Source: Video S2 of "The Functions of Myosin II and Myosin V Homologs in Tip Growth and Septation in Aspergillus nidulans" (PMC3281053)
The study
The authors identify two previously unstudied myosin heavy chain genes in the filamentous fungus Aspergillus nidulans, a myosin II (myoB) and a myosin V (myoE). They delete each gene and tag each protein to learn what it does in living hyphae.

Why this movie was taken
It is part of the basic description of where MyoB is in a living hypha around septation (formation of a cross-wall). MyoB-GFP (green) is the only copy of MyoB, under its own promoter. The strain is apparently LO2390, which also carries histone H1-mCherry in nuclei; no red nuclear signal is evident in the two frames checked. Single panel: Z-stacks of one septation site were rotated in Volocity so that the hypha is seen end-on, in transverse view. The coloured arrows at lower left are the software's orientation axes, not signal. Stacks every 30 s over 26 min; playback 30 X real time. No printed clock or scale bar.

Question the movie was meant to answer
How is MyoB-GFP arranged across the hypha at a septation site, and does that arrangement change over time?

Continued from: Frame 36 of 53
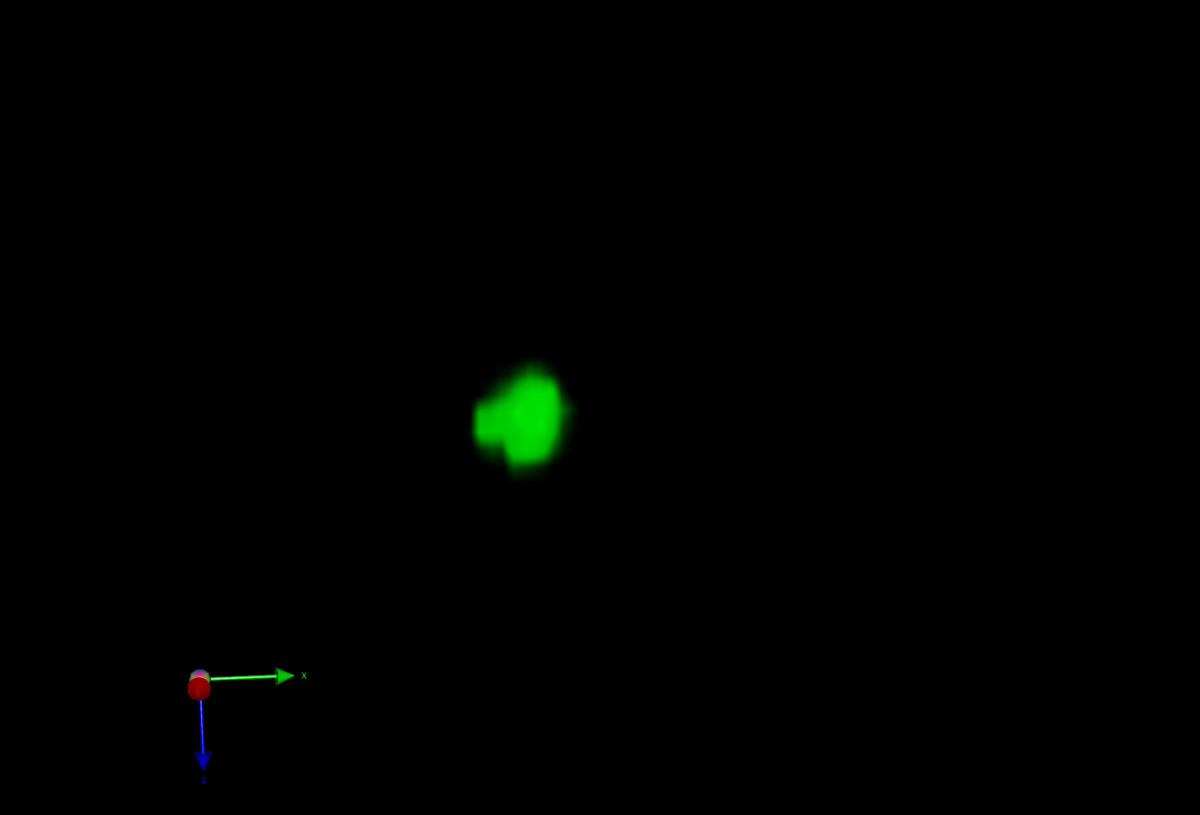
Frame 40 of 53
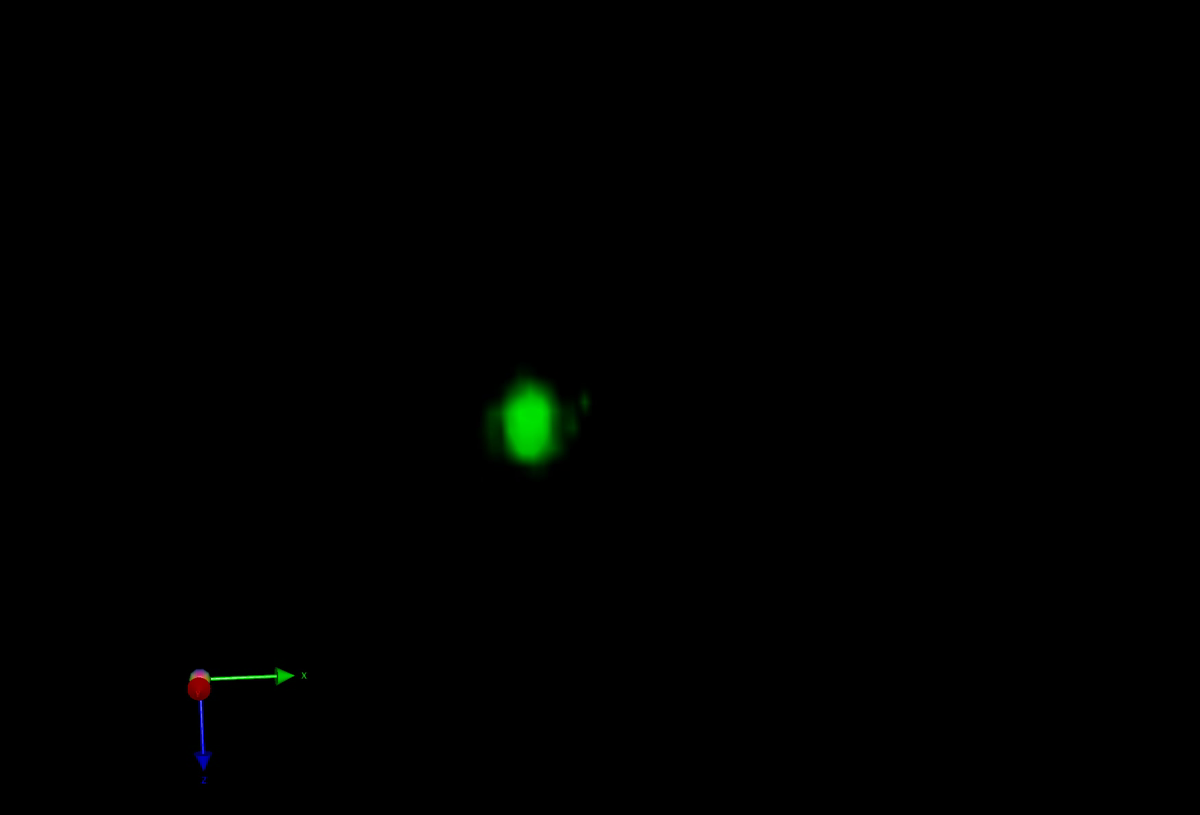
The hypha is carrying MyoB inward as a compact, bright core while the material outside it disperses, now about 19.5 minutes in. The large side lobe dimmed and broke up within 30 seconds and lost its separate form by one minute, leaving only a weak shoulder that changed further. Such a short life argues against a stable lagging ring segment. Part of it may have been drawn into the core, but the visible signal fell by over 40%, so release to the cytoplasm is probably involved too.

Constriction was irregular: the core wavered in width and outline, then became clearly compact in the last 30 seconds, ending roughly a fifth narrower and a fifth shorter. This time the opposite flank retreated more, so the earlier off-centre closure was not sustained.

Weak MyoB remains beside both flanks. On one side a spot returned at the same place as the earlier one, where the ring's edge lay before constriction, and another flickered slightly farther out, beyond the ring's original edge. MyoB that far out is unlikely to belong to the narrowing ring; it is more probably at the lateral cortex beside the septum, shed or newly gathered there. The ring's opening is still unresolved.

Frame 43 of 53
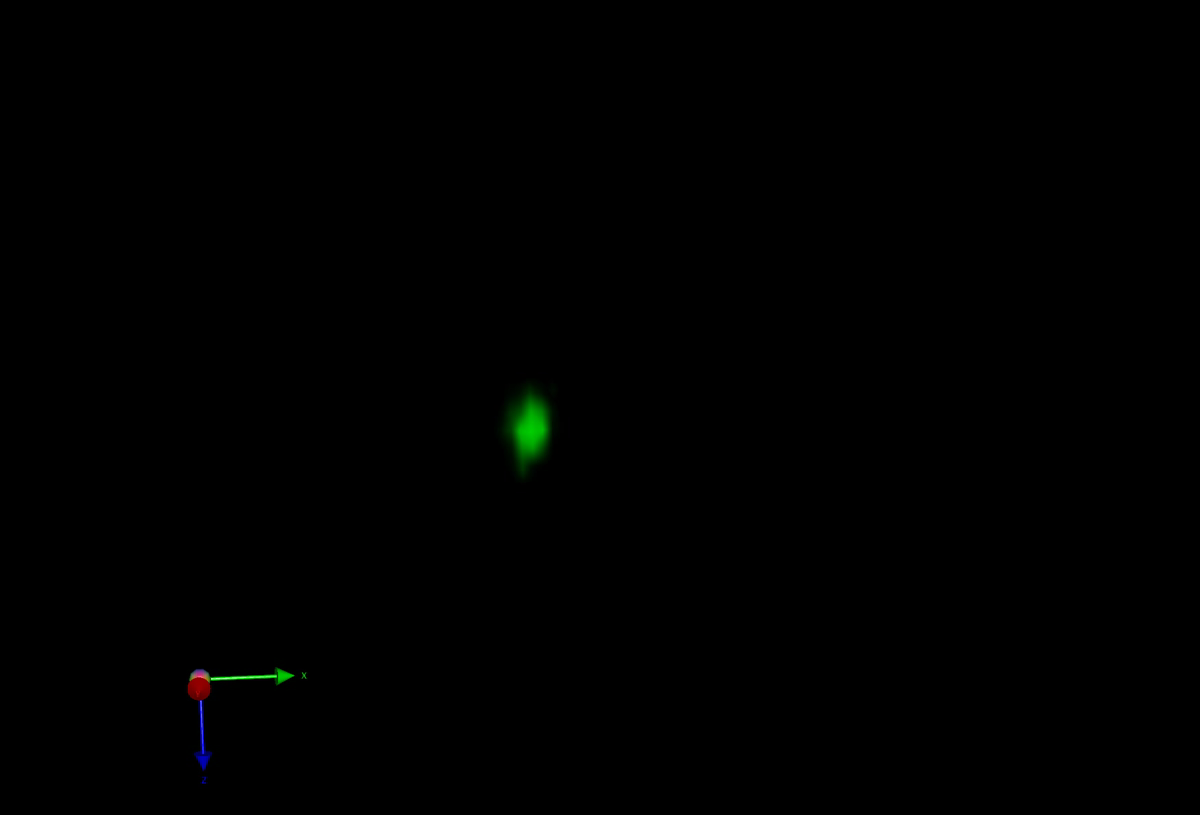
The hypha is now visibly losing MyoB from the septal core as it constricts, about 21 minutes in, so the ring is probably disassembling. Until now the core's brightness sat at the display's upper limit, which hid any change in MyoB density. Over these 90 seconds the core became roughly a third narrower and fell below that limit, most clearly in the last minute, and the visible signal dropped by more than half. Shrinkage alone should concentrate MyoB, so release to the cytoplasm is now probably outpacing packing. Gradual bleaching would not easily explain so quick a drop, although a very small ring under the resolution limit also looks dimmer.

The weak MyoB beside both flanks and the outlying spot vanished within a minute, which supports their being short-lived strings or patches beside the septum.

Narrowing was uneven: the core briefly shortened without narrowing, then became a slender body with a faint tail toward one face. That tail may be a last strand leaving the ring, but one frame cannot establish this. A residual pore remains unresolved.

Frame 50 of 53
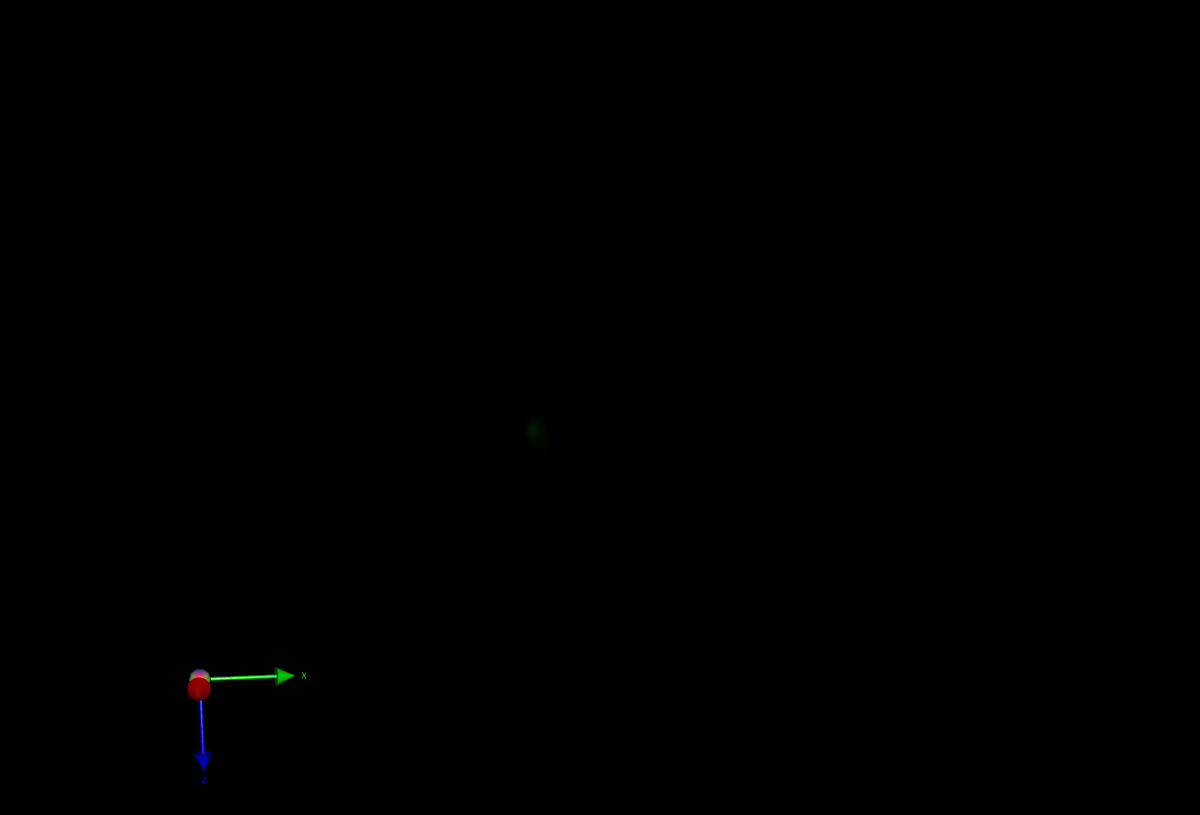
The hypha has nearly emptied the septum of MyoB by about 24.5 minutes, roughly 19 minutes after the ring closed. The loss was interrupted: the core first rebounded for 30 seconds, becoming slightly broader and brighter with a lobe on one flank. It then shrank and dimmed abruptly, losing both the lobe and the tail and more than half its visible signal in 30 seconds. Over the next two minutes it faded while its size changed much less, and most of what remained vanished in the last 30 seconds.

Fading without matching shrinkage fits MyoB leaving in place, probably as the actin beneath it comes apart and the motor returns to the cytoplasm for reuse, although at this size blur would hide some further shrinkage. Dispersed MyoB would be too dilute to see here. In the side-view Video S1, cytoplasmic MyoB recovers as the septal signal fades, which favours return over degradation. The stepwise loss argues against bleaching as the main cause.

MyoB therefore seems to be needed while the cross-wall is built rather than as a lasting part of it; in Neurospora, myosin likewise disappears once septation is complete [PMC4011870]. Ascomycete septa usually keep a central pore, but neither pore nor wall is visible here.

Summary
The hypha divides its tube with a cross-wall built behind a cortical ring. MyoB, the myosin II heavy chain, probably gathers on actin beneath the membrane, helps tension and guide the ring inward, and leaves when the work is done. Actin, membrane and wall are unlabelled here.

MyoB began as unstable cortical patches (0 to 2 min), accumulated sharply into a broken band by 3 min and closed into a ring by about 5.5 min. The hypha kept loading MyoB until about 9.5 min while the outer width held. Narrowing then came in steps: about a tenth between 9.5 and 10.5 min, another near 12 min, and a pause. From 14 to 16 min a bulge of MyoB widened the outline on one flank, and the core then shrank quickly. By 19.5 min the ring was a compact core less than half its original width, so some of the MyoB travelled inward with it, although how much cannot be read because the core's brightness sat at the display limit. Separate side patches came and went from about 16.5 to 20 min. After a brief rebound near 21.5 min, the core shrank abruptly, then faded largely in place, leaving a trace at 24.5 min.

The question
The movie answers clearly that MyoB forms a cortical ring across the hypha and that the ring changes over time. Frame 1 shows separate patches, and frame 12 a closed ring around a MyoB-poor centre. Frames 22, 29, 36 and 40 show it narrowing, and frames 43 to 50 show its loss, interrupted by a rebound.

The answer is partial for later geometry. From frame 22 onward, axial blur and display-limited signal fill the centre, so a small ring cannot be told from a disc, and pore size is unknown. One septum without an actin or wall marker also cannot show what drives constriction. Absence of visible MyoB at the end is not evidence of degradation; in the side-view Video S1, cytoplasmic MyoB thins as rings form and partly recovers as they fade, which favours capture and return.

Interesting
The hypha waited about four minutes between closing the ring and narrowing it, while MyoB still accumulated. Neurospora rings wait about two minutes [PMC4011870] and fission yeast rings mature for about ten [PMC8471060]. This could mean constriction awaits enough motor, a signal such as the septation initiation network, or wall synthases. I am fairly sure of the delay, not its cause. Imaging MyoB with actin and a chitin synthase, then inhibiting each, would test it.

MyoB appeared beside the shrinking core, out near the ring's original edge, and dispersed before the core briefly rebounded. Video S1 shows MyoB strings reaching along the hypha from shrinking septa, and fission yeast rings expel actomyosin bundles as they contract [PMC5077295], so these are probably strings seen end-on. I am confident of the patches, fairly confident they are strings, and unsure whether they are shed or newly assembled. Side views of the same stacks, plus photoconvertible MyoB, would separate these.

The last MyoB lay off the original ring's centre, by roughly a quarter of its radius, toward the flank with the strongest first patch. Closure may be eccentric, biased by early assembly or uneven wall growth. My confidence is low, because the hypha could have drifted. Membrane and wall markers across many septa would test it.

